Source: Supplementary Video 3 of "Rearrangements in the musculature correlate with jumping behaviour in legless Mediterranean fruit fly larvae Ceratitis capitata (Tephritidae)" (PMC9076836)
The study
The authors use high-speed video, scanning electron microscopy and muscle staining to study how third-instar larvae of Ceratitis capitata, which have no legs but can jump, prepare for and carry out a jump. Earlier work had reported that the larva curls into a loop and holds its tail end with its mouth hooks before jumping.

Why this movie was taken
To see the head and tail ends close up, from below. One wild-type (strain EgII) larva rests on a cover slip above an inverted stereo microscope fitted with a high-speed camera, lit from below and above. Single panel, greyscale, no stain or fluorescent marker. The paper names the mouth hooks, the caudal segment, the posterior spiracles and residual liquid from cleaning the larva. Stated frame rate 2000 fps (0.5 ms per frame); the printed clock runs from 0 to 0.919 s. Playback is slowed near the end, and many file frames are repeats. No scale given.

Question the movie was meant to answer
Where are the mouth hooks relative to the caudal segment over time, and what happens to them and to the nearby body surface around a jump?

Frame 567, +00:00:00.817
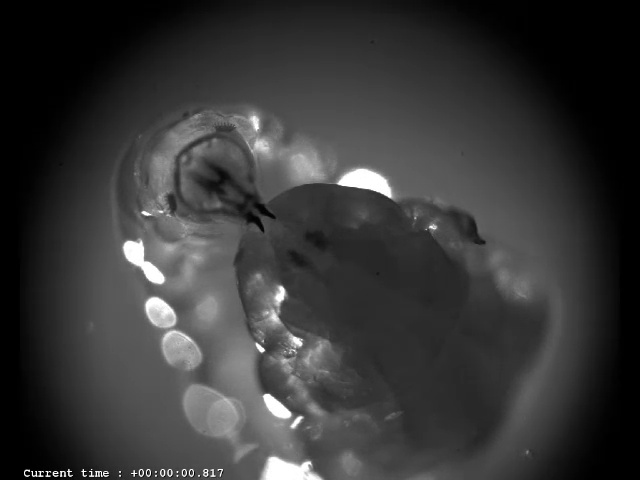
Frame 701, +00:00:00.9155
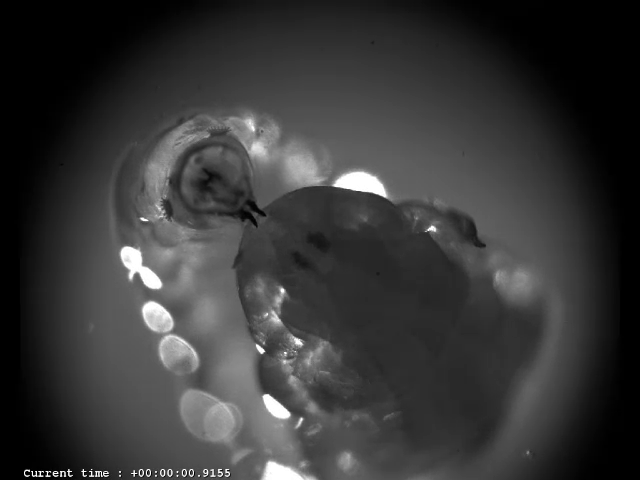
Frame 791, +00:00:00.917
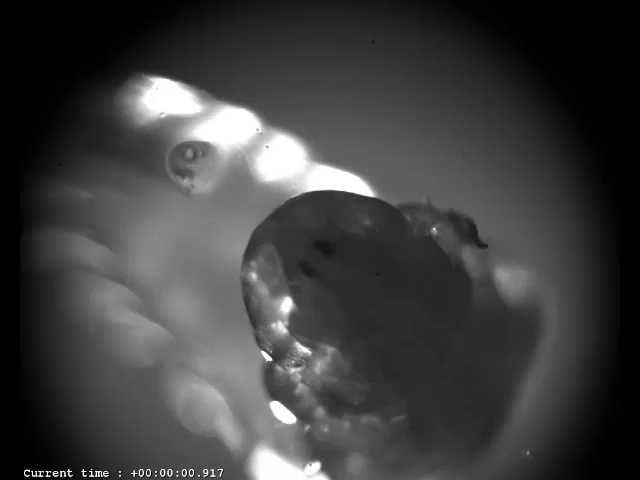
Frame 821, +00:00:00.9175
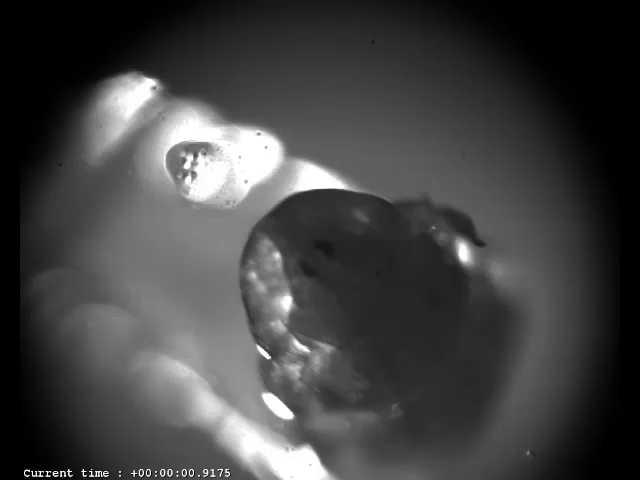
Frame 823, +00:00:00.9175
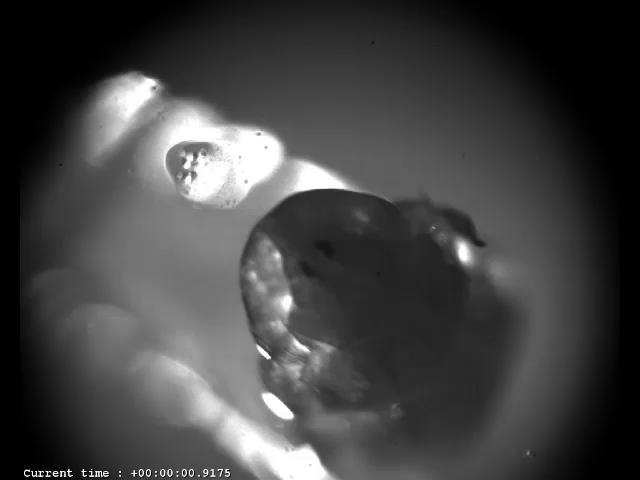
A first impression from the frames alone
Quick hook step and a brief halt just before the latch opens. The hooks creep until about 0.90 s, then move about ten times faster for 10 to 15 ms, with their tips drawing together. They hold nearly still for about 1.5 ms until the clock reads 0.916 s, and are gone in the 0.9165 s frame. The step is slow enough for muscle; the release is not. Inference: either a deliberate final pull, or a partial slip caught at the rim. The two imply different control: an active trigger or passive failure of the hold.

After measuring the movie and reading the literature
Maggot's mouth-hook latch jerks before letting go
In the one close-up jump filmed (1 larva, 1 jump), the mouth hooks holding the maggot's tail jerked back about 3 pixels some 10 to 15 thousandths of a second before launch, slowed for about 5 ms, then sped up again until release, although the paper says no hook movement could be seen before launch.

The evidence is one jump by one larva, and the cause of the movement could not be tested: there is no second close-up jump, second view, force or muscle record, and the other two movies cannot show the hooks before launch.

A medfly maggot jumps by hooking its mouth hooks into the skin of its own tail, tensing the loop and letting go. A muscle could pull the trigger, or the hold could simply fail. The source paper favours failure by friction, and says the hooks paused and that no hook movement could be seen before launch.

I read the clock in each kept image and tracked both hook tips and the posterior spiracles. From 290 to 900 ms the hooks drift slowly away from the spiracles. Between 901 and 906 ms the distance grows from 44.2 to 48.0 px, about ten times the preceding rate; no earlier interval of similar length exceeds 1.1 px. A fixed speck stays still, so the camera did not jolt. The step is real, though about 5 ms long.

The halt is not where the reader put it. The hooks slow between 906 and 911.5 ms, to a speed within their earlier range, then accelerate: 0.13, 0.35 and 0.61 px/ms up to 916 ms. They are gone at 916.5 ms. The last images look still because each is held for about 30 file frames. The paper's 'apparent cessation' may be this effect or the 906-911 ms lull; I cannot tell.

During the step the head and visible anterior body shift together away from the tail, the spiracles shift the other way, and skin just ahead of the hooks hardly moves. That favours a partial slip. Other landmarks disagree: the lamella below the hooks first follows them, one box on the tail's upper edge moves with them, and the spiracles differ from each other. Late in the sequence the hooks also appear shorter, so some of the final motion may be tilt. Hook shafts come together in proportion to the tips during the step, so roll or a narrowing rim explains the convergence as well as hook closure would.

The paper's figure from this movie samples 0.900 then 0.920 s and misses the event. Beetle larvae also lose their grip in stages over milliseconds (PMC8769368), so staged failure has a precedent; I found no report of it in a mouth-hook latch. The result refines the published account and disagrees with one sentence of it. Tracking hooks and marked tail skin from two angles in many jumps and failed loops would decide.

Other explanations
1. Active final pull, or a brief body contraction that provokes the slip, about 20%. For: 5 ms is possible for muscle; motion is along the pull direction; the lamella follows the hooks at first. Against: the spiracles recede and not follow, and the head and visible anterior body shift with the hooks, so it is not a hook-only stroke. No muscle test exists.

2. Head roll or tilt seen in projection, about 15% as the main cause. For: shafts and tips converge in proportion during the step, the hook axes turn about 2 degrees each, and the head tilts steadily earlier. Against: hook length and area hardly change in the step, and the spiracles and anterior body also shift. It may fully explain 'tips drawing together', as may a narrowing rim. In the last 9 ms hook length does fall, so tilt is more of a concern there.

3. Stretch or buckling of the fold without sliding, about 8%. For: transient lamella motion with the hooks. Against: that skin mostly returns, and skin ahead of the tips stays put.

4. Camera jolt, playback-rate or codec artefact, under 2% for the step: fixed speck still, clock read per image, step over three successive images. Slowed playback is the likely source of the reported halt.

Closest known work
Nearest: PMC9076836 (source, opened). Same film, same frictional-slip mechanism; it describes a cessation and no hook movement before launch. What is left as new is only the kinematics: a fast step 10-15 ms before launch, a lull, and speeding-up before release, in 1 jump.

PMC8769368 (opened): jumping Laemophloeus beetle larvae whose leg grip fails not all at once but over a 'latch-decoupling phase' averaging 5.5 ms. Same: staged loss of grip over milliseconds. Differs: six legs on a substrate, not one hook pair on the animal's own tail. So staged grip failure as such is not new.

PMC6304126 (opened): Dracula ant snap-jaw, released when one mandible slides across the other. Same: sliding release. Differs: microsecond scale; no separate earlier slip step in the passages read.

PMC10719317 (opened): frictional slip in plastic blocks as a series of small ruptures. Physical analogy only; those follow the first rupture.

Maitland 1992 and Farley et al. were not available; known only as cited.

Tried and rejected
- The 1.5 ms standstill: rejected; hooks move 0.61 px/ms then.
- Tip convergence as hook closure: not supported; shafts converge in proportion in the step.
- Earlier similar steps from 290 to 900 ms: none; largest hook shift in 3-7 ms was 1.3 px, against 3.1 px for the step.
- Camera jolt: the first automatic specks were body features; a truly fixed speck settled it.
- Clean skin-recoil test: inconclusive; landmarks disagree, and lamella patches match poorly.
- Repeat in Videos 1 and 2: not resolvable.
- Hooks before 290 ms: not traced reliably, as they merged with other dark parts, so an earlier step there is not excluded.

